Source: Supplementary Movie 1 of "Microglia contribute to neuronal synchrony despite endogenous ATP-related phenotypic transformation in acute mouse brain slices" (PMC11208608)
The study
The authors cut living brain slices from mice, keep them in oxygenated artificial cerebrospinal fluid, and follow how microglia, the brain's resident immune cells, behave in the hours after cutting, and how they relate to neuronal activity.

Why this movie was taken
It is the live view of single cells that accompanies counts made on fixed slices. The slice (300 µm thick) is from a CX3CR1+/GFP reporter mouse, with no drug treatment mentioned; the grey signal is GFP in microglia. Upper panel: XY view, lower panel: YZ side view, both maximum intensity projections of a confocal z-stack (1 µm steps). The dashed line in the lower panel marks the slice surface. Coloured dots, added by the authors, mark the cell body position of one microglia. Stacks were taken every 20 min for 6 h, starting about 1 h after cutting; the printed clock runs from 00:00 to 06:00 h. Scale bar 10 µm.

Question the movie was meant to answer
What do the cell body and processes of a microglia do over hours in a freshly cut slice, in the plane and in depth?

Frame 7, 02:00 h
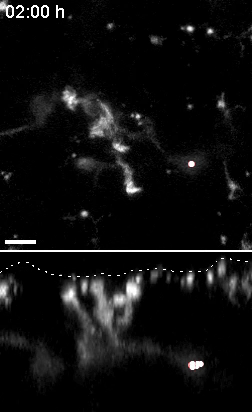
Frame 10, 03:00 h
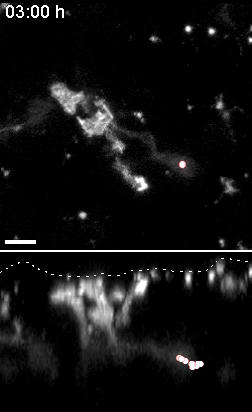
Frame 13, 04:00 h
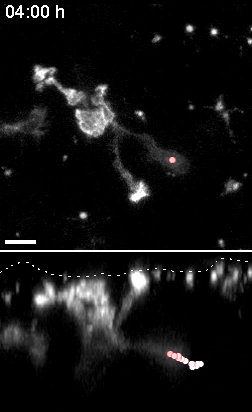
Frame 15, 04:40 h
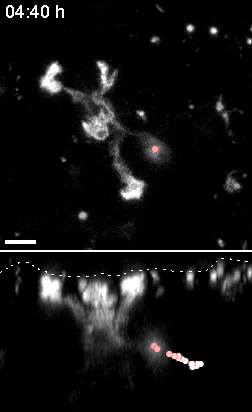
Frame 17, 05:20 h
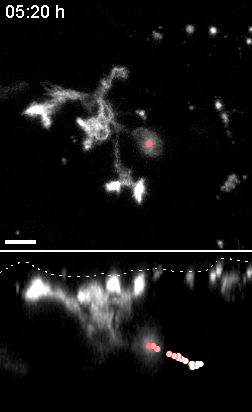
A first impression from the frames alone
The soma is drawn in bursts into a nearly fixed branch base, then its rise stops. Seen: branches are established by 02:00. The body then advances in unequal steps along a pre-existing process, which shortens while the branch base barely moves. Almost all of the 6-7 µm rise is over by 04:40; later steps are nearly horizontal and end beside the base, about 24 µm deep. Established: bodies can follow processes after injury. Inference: the anchored process sets path and depth, so the body homes on its own arbor junction rather than on the cut face. It could also be avoiding the damaged outer layer.

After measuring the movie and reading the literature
Microglia cell body slides along its own arm
In a freshly cut mouse brain slice, one marked immune cell first set up a branched arm near the cut surface, and over the next hours its cell body moved mostly sideways along that arm and ended beside the arm's base, still about 24 µm below the surface.

The tests that would show cause, cutting the link or imaging beyond 6 h, cannot be run on this movie. One depth test also came out weaker than it first looked. What follows describes one fully tracked cell.

A microglia that relocates must bring its bulky cell body along. The question is whether the body heads for the cut face or follows what its own processes have built. Here it moves along its own process. A thin link to a branched arbor below the surface is visible by 01:20, before the body makes net progress. From 02:00 the body advances about 20 µm sideways and the link shortens from about 33 to 12 µm, while the fork at the arbor base stays within about 2.6 µm. Dots and a dot-masked GFP centroid agree and debris drift is small. Steps are uneven: a near-stop at 02:40-03:20, then 4.7 µm in one interval, with a spindle-shaped body before it and a rounder one after. Sampling every 20 minutes cannot resolve true bursts.

The rise is about 6 µm. By the dots almost all of it is over by 04:40; by GFP about 80% is. The body ends about 24 µm deep. It passes within about 1 µm of the link's earlier depth, closer than a straight line to the base. However, its own start-to-end line fits the GFP depths equally well; only the dots favour the link. In the plane the routes cannot be separated. The levelling needs no brake, since the inner link is nearly flat, and recording ends on arrival, so a stop at the junction is not shown.

Other cells give mixed support. In Movie 3, two of six bodies, the two whose arbors were clearly off-centre, moved 8-10 µm toward them. A third moved 13 µm without a clear match, and three moved 3-5 µm. In Movie 2 the body stayed put under a surface arbor for at least 80 minutes. A faint second cell in this movie may slide along its own process.

The paper describes directed movement to the surface and shows this cell in Fig. 1k, without separating sideways from vertical travel or relating body to link. Somata translocating along processes are already described in slices from prion-infected mice, and leading processes after laser injury. What remains new is one measured case in which 'moving to the surface' was mostly sideways along an existing arm. Pulling force, ownership of the whole arbor and homing on the junction remain untested.

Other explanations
1. Soma climbs a surface gradient directly. Against: about 24 µm sideways for 6 µm up, ending about 24 µm deep. The gradient may guide the branches and so the soma indirectly. As sole guide of the soma: 0.1.
2. Straight oblique move toward a cue near the arbor, with the arm merely alongside. For: the soma's own straight line fits GFP depth as well as the link does. Against: link and soma stay continuous and the link shortens as the soma advances. 0.2.
3. Avoidance of the damaged outer layer. Compatible with the final depth, untested. As main cause of the depth: 0.15.
4. Drift, swelling or projection artefact. Against: debris mostly under 1 px and GFP agrees with the dots. Below 0.03.
5. Hand-placed dots create the jumps. Steps under 1 µm are within error; the 4.7 µm step is also in the GFP centroid. 0.1 for unevenness overall.
6. The surface arbor partly belongs to another cell: dim round patch near (92,108) and a second deep root at x 80-90. Not excluded, 0.2.
7. Temporary pause, rising again after 6 h. Not testable, 0.4.
(These are not mutually exclusive.)

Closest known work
NEAREST, PMC12782555 (opened): reactive microglia in acute slices from prion-infected mice extend processes, then 'cell somas translocated along some of these processes while others retracted', intermittently. Same: soma follows an existing process in stages in an acute slice. Differs: diseased tissue and neuron targets; control slices showed limited somatic mobility; no comparison with arbor-base depth in the passages read.
PMC13476746 (opened): after a cortical laser lesion in vivo, migrating microglia form one leading process and retract the others. Same process-first order. Differs: 4-6 h sampling.
PMC9674339 (opened): zebrafish microglia move the centrosome into one branch; an organelle, not the soma.
PMC13365027 (opened): somatic mobility in aged slices; passages found did not address branch following.
PMC8732885 (opened): embryonic microglia review; only reference-list hits.
PMC11790904 (abstract only): leading-process extension and saltatory somal translocation in neurons.
PMC5965271: not in the open collection.
LEFT AS NEW: one 3D track with link shortening and base position in a slice with no drug or disease mentioned, showing that 'movement to the surface' was mostly lateral in this cell.

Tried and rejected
Xy link against chord: deviations overlap (0.0-1.1 against 0.0-1.4 µm). Depth path against the soma's own straight start-to-end line: not separated by GFP, weakly by dots, so 'path-following in depth' was lowered. Chord result is robust to base depth, but the base z itself at x 120-124 is contaminated by the bright tower (SD 4-6 px). Tortuosity as a sign of tension: 1.04 to 0.98, too coarse. Movie 3 arbor direction: fits 2 of 3 movers only. Left-cell whole-region centroids were contaminated, so that reading is visual. GFP centroids in frames 3-4 failed. Movie 2 has no depth scale in this rendering, so only near-stationarity is used. Movies 4-7 not opened (reconstructions or ATP imaging by their legends). 'Rise stops' as a separate event: not supported.

